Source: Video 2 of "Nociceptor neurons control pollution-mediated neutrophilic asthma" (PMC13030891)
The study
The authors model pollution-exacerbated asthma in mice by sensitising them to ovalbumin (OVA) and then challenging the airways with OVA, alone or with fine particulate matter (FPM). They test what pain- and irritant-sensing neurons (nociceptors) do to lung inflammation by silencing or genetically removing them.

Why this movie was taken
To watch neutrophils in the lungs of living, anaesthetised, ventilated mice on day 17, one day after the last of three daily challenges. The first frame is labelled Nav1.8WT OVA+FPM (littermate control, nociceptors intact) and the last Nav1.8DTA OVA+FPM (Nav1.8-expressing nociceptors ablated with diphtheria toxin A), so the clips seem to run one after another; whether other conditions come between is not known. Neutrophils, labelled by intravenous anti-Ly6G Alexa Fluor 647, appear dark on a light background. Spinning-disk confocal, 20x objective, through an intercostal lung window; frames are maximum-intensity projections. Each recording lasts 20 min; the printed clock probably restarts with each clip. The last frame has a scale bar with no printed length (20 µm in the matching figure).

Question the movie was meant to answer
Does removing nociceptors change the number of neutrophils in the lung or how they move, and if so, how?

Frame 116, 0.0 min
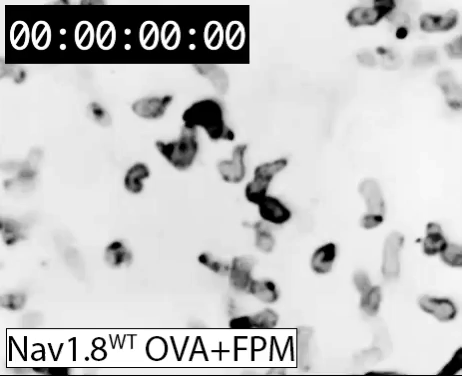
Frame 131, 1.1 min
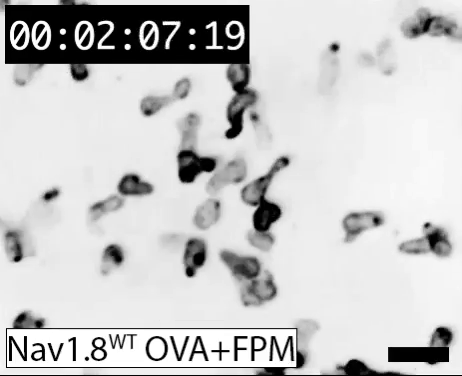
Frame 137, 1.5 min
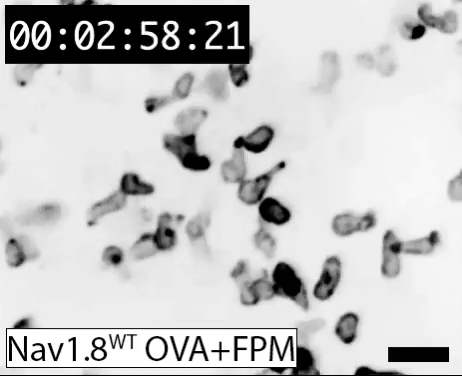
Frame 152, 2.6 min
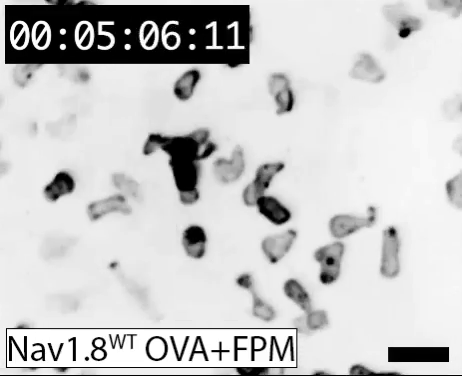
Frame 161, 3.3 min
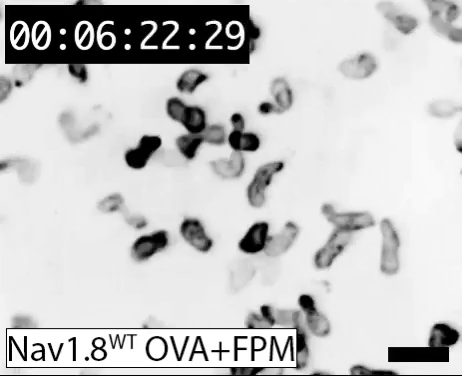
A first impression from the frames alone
A neutrophil pours through a fixed neck, and a cell then sits at the exit site for the next ~16 min. The notes follow a two-lobed cell that moves its contents through a narrow waist from about 0:25 to 4:15 and ends as one body, Ly6G-rich knob last. They then drop it. Comparing the sheets, the receiving lobe sits where a small neutrophil is seen in nearly every later frame (4:15 to 20:00), within roughly 2-3 µm, while neighbours come and go. A cell squeezed through a capillary constriction by flow would be expected to move on. Arrest at the exit also fits completed transendothelial migration or adhesion just past a narrowing. The hourglass shape, stationary neck and trailing knob resemble diapedesis, but the vessel wall is unlabelled and identity rests on position only.

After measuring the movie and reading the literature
Neutrophil squeezes through narrow neck, then apparently stays
In one living mouse lung, one white blood cell squeezed through a fixed narrow spot over about four minutes, and a cell that is probably the same one then sat just beyond it for the remaining 16 minutes, which resembles the stopping and squeezing already known in the smallest lung vessels.

First, the limits. This is one event in one clip. No vessel wall or plasma is labelled, so where the cell lay cannot be tested, and the other movie has no neutrophils.

What is seen is clear for the first 4 min. A pale neutrophil in the nociceptor-intact lung puts a small knob ahead of itself; the knob swells while the rear body shrinks. Signal beyond the waist rises from 1% to 100% without turning back (n7, merged with the clock label, left out). The waist stays within about a micrometre of one place, the body stays connected, and its total signal changes little. So one cell flows through a fixed gap. The dark rear knob enters last. Image shift is at most half a micrometre.

The receiving spot is then occupied in 44 of 44 images, with a centroid shift of 2 to 3 um over 15.7 min, depending on the measuring circle. That it is one cell throughout is an inference, at 75-80%. Matches across the brightest overlaps (0.95, 0.87, 0.97) beat all 106 unrelated cells, but the joins at about 5.7 and 13.8 min are no better than many unrelated pairs, and the cell loses almost half its signal by 10 min while the field does not dim. Another long-staying cell faded too, so fading need not mean a swap.

What does it mean? The reader expected a cell squeezed through a capillary to move on. Published work says otherwise: lung neutrophils stop, stretch and resume, with transit of seconds to 20 min and about a third stationary. In this clip 6 other sites were held at least 10 min, and 1 in the ablated clip. Still, of 12 cells compared at one time this was the only one to stay that long, so its stay is unusual here. All tracks together outline a capillary-like mesh. Slow intravascular squeezing followed by adherence is the best account (about 75%). Diapedesis (about 15%) is not excluded: the hourglass and rear knob fit both, and no cell re-used the donor spot.

The source paper does not describe the event; in Figure 4L the stay would count as 'adherent'. No second lasting dumbbell was detected in either clip, so whether squeezing leads to arrest, or whether nociceptors matter, is untested. PMC13419584 is the nearest known work. What remains new is a single timed example, of modest interest.

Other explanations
1. Transendothelial migration, then arrest outside the vessel (~15%). For: hourglass, fixed neck, trailing Ly6G-rich knob, no re-use of the donor spot, long stay, lavage neutrophilia in this model. Against: nothing marks a wall; capillary squeezing gives the same shape. Antibody given before imaging also labels cells that leave later, so brightness cannot decide.
2. The dwelling cell was replaced (20-25%; separate question of identity, can combine with any other reading). Candidate moments n13-14, n20-24, n32-33. For: weak pattern match at two of them and a ~45% signal loss by n24, pale cell and thread at n21-23. Against: n14-n24 0.95 and n19-n24 0.87, mask overlap 0.85 at n13-14; another long stayer also faded, from 63-94 to 43-49, so fading may go with long residence.
3. Two touching cells trading apparent area (~5%). Against: connected body, roughly constant signal, one-way transfer.
4. Drift, focus or repeated images (<2%). Against: shifts <=0.5 um; repeats removed.

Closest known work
Nearest: PMC13419584 (opened). It states that neutrophils 'repeatedly stop, elongate and resume movement' through pulmonary capillary segments (LPS-inflamed lung, vessels shown, capillary diameter 5.6 um, 0.10 um/s). Same: squeezing and stopping. Left as new: only one timed example of a complete transfer and then a ~16-min stay, in pollution-exacerbated asthma; no new principle.
PMC12126238 (opened): 75% of lung neutrophils with prolonged transit, deforming in capillaries <5 um. Differs: unchallenged lung.
PMC8089477 (opened): cites transit of 2 s to 20 min and 35% stationary/adherent. Same: the stay.
PMC3603890 (opened): model of passage through a constriction; cites that about half stop at least once, some needing >20 min.
PMC4192594 (opened): skin; neutrophils crawl inside capillaries without emigrating.

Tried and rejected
Component tracking of the dweller failed after n14 (merges); replaced by patch correlation with a null of unrelated cells, which bridges the bright overlaps but not n13-14 or n32-33. The projection-floor test (missing fraction <=0.01 at n20-23) is weak, since a brighter cell passes it. The first signal fractions used a cut behind the waist and were redone. My earlier figure of 17% long stayers in DTA came from repeat samples of one site, and the WT 13% from a few sites including this one; I now give sites. Small dwell drift depended partly on the measuring circle. Dimming cannot be read as antibody loss.

